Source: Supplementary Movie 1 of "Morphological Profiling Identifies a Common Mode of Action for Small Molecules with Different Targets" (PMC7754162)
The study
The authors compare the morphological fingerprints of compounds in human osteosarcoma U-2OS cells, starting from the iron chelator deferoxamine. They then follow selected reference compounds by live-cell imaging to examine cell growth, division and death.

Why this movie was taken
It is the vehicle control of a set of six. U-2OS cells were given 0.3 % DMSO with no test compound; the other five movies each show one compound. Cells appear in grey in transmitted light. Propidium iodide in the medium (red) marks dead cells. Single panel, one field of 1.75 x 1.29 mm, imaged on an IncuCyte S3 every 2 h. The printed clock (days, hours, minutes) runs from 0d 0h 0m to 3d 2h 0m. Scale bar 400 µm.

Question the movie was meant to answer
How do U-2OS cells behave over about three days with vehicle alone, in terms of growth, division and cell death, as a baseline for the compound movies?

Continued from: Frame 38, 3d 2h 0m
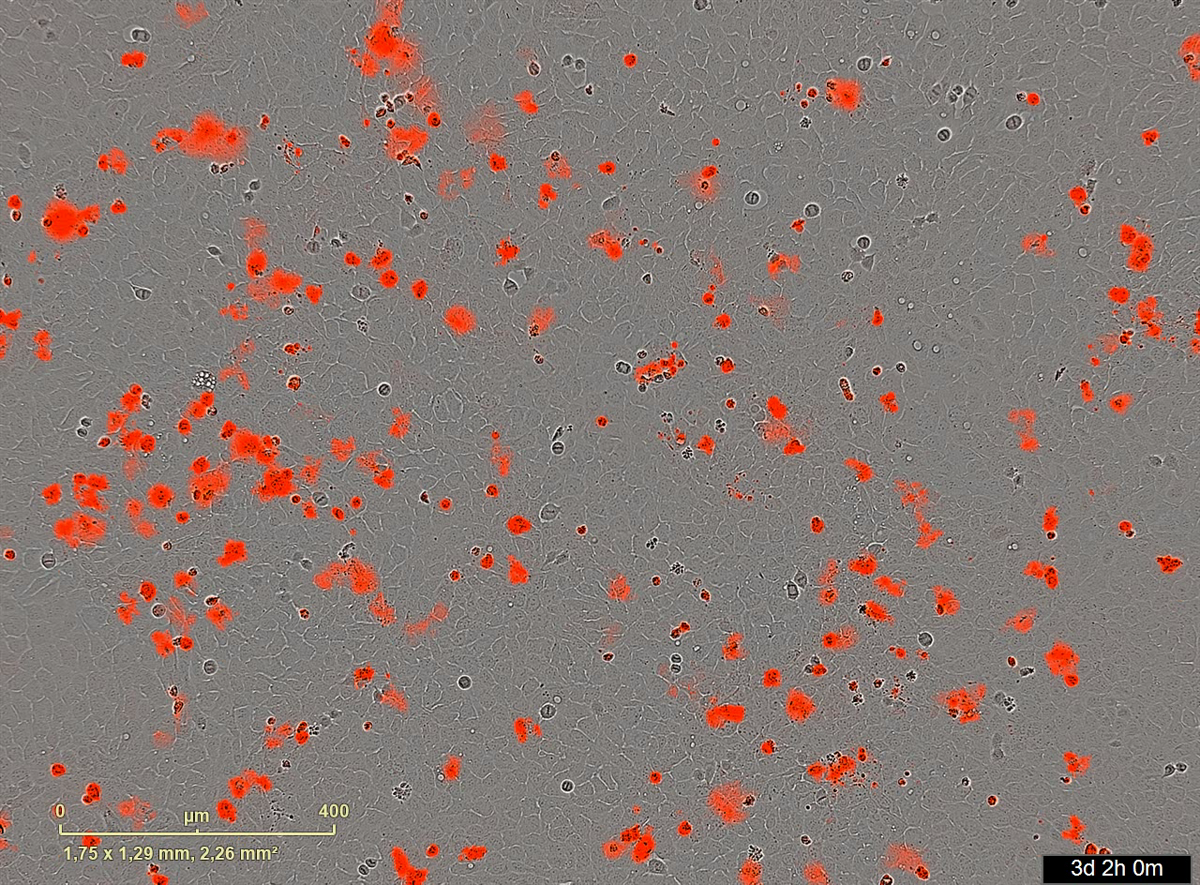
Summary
U-2OS cells move and divide by remodelling adhesion: each flat cell rounds up for mitosis, splits, and its daughters respread. The movie begins with loose islands and roughly 40 % bare substrate. Asynchronous division and migration cut this to about 15 % at 20 h and 3 % at 1d 16h, a nearly continuous sheet, and by 2d 20h I could no longer find the last gap. Rounded cells and tight pairs rose to about 50 at 1d 22h, then stayed near 40-50 to 3d 2h, many with metaphase-like bars. Crowding therefore did not stop the cycle, although a falling mitotic fraction is possible because I have no total cell count.

Death ran alongside. Propidium iodide-positive bodies numbered about 10 at 2 h, 20 at 1d 16h, 35 at 2d 4h, 120-135 at 2d 20h and 150-170 or more at 3d 2h. Cells often fragmented before staining, which fits apoptosis followed by membrane failure. Corpses then broadened, the largest to about 75 µm, and faded, probably as nucleic acid leaked out.

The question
The movie answers this partly. Growth and division are clear: cells spread from islands (0d 0h) to a dense sheet with many mitoses (1d 6h) and still divide when confluent (2d 4h to 3d 2h). Death is low and flat for the first day. Stained bodies then increase from about 1d 6h, doubling roughly every 11-12 h, faster than a population with a cycle of about a day can grow, so death per cell probably rises too. The increase is striking only after two days (compare 2d 4h, 2d 20h and 3d 2h), and division does not visibly collapse.

The vehicle label is likely rather than certain, but this is the only movie of the six whose cells close the sheet completely. It also ends with more stained bodies than the other five, so raw stained counts cannot rank compounds without a cell count. Rates remain uncertain. Two-hour sampling misses brief mitoses, some rounded cells may be dying, and stained counts miss fragmented, detached or faded corpses. The 0 h frame probably lacks fluorescence, as in the whole set. This is one field, and no untreated comparison isolates DMSO's effect.

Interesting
Deaths are unevenly spread: they are densest left of centre from 2d 8h, frequent toward the lower right, and sparse at upper right, where substrate stayed bare longest. Local crowding, related cells sharing a defect, or signals from dying neighbours could explain this; chance remains possible. My confidence in the unevenness is moderate, in any cause low. Spatial statistics across wells, lineage tracking and a live caspase reporter would test it.

A cell packed with refractile vesicles excludes propidium iodide to the end. It can be followed back to about 0d 12h; its vesicles enlarge from about 1d 12h, and in some 60 h I never saw it divide while neighbours did. It could be a stressed survivor with vacuoles or lipid droplets that has left the cycle. I am fairly sure its membrane stays intact, but unsure what the vesicles are. Lipid and lysosome dyes, with longer imaging, would separate these.

The late upper gaps became smooth-edged and round, the larger then oval, before closing, suggesting that this cancer line can form contractile actin arcs shared between neighbours. The shape is clear, but the mechanism is a guess, since in models of epithelial sheets crawling alone can close gaps (PMC3053312). Live actin and myosin labels, laser cutting of the gap edge and myosin inhibition would test it.

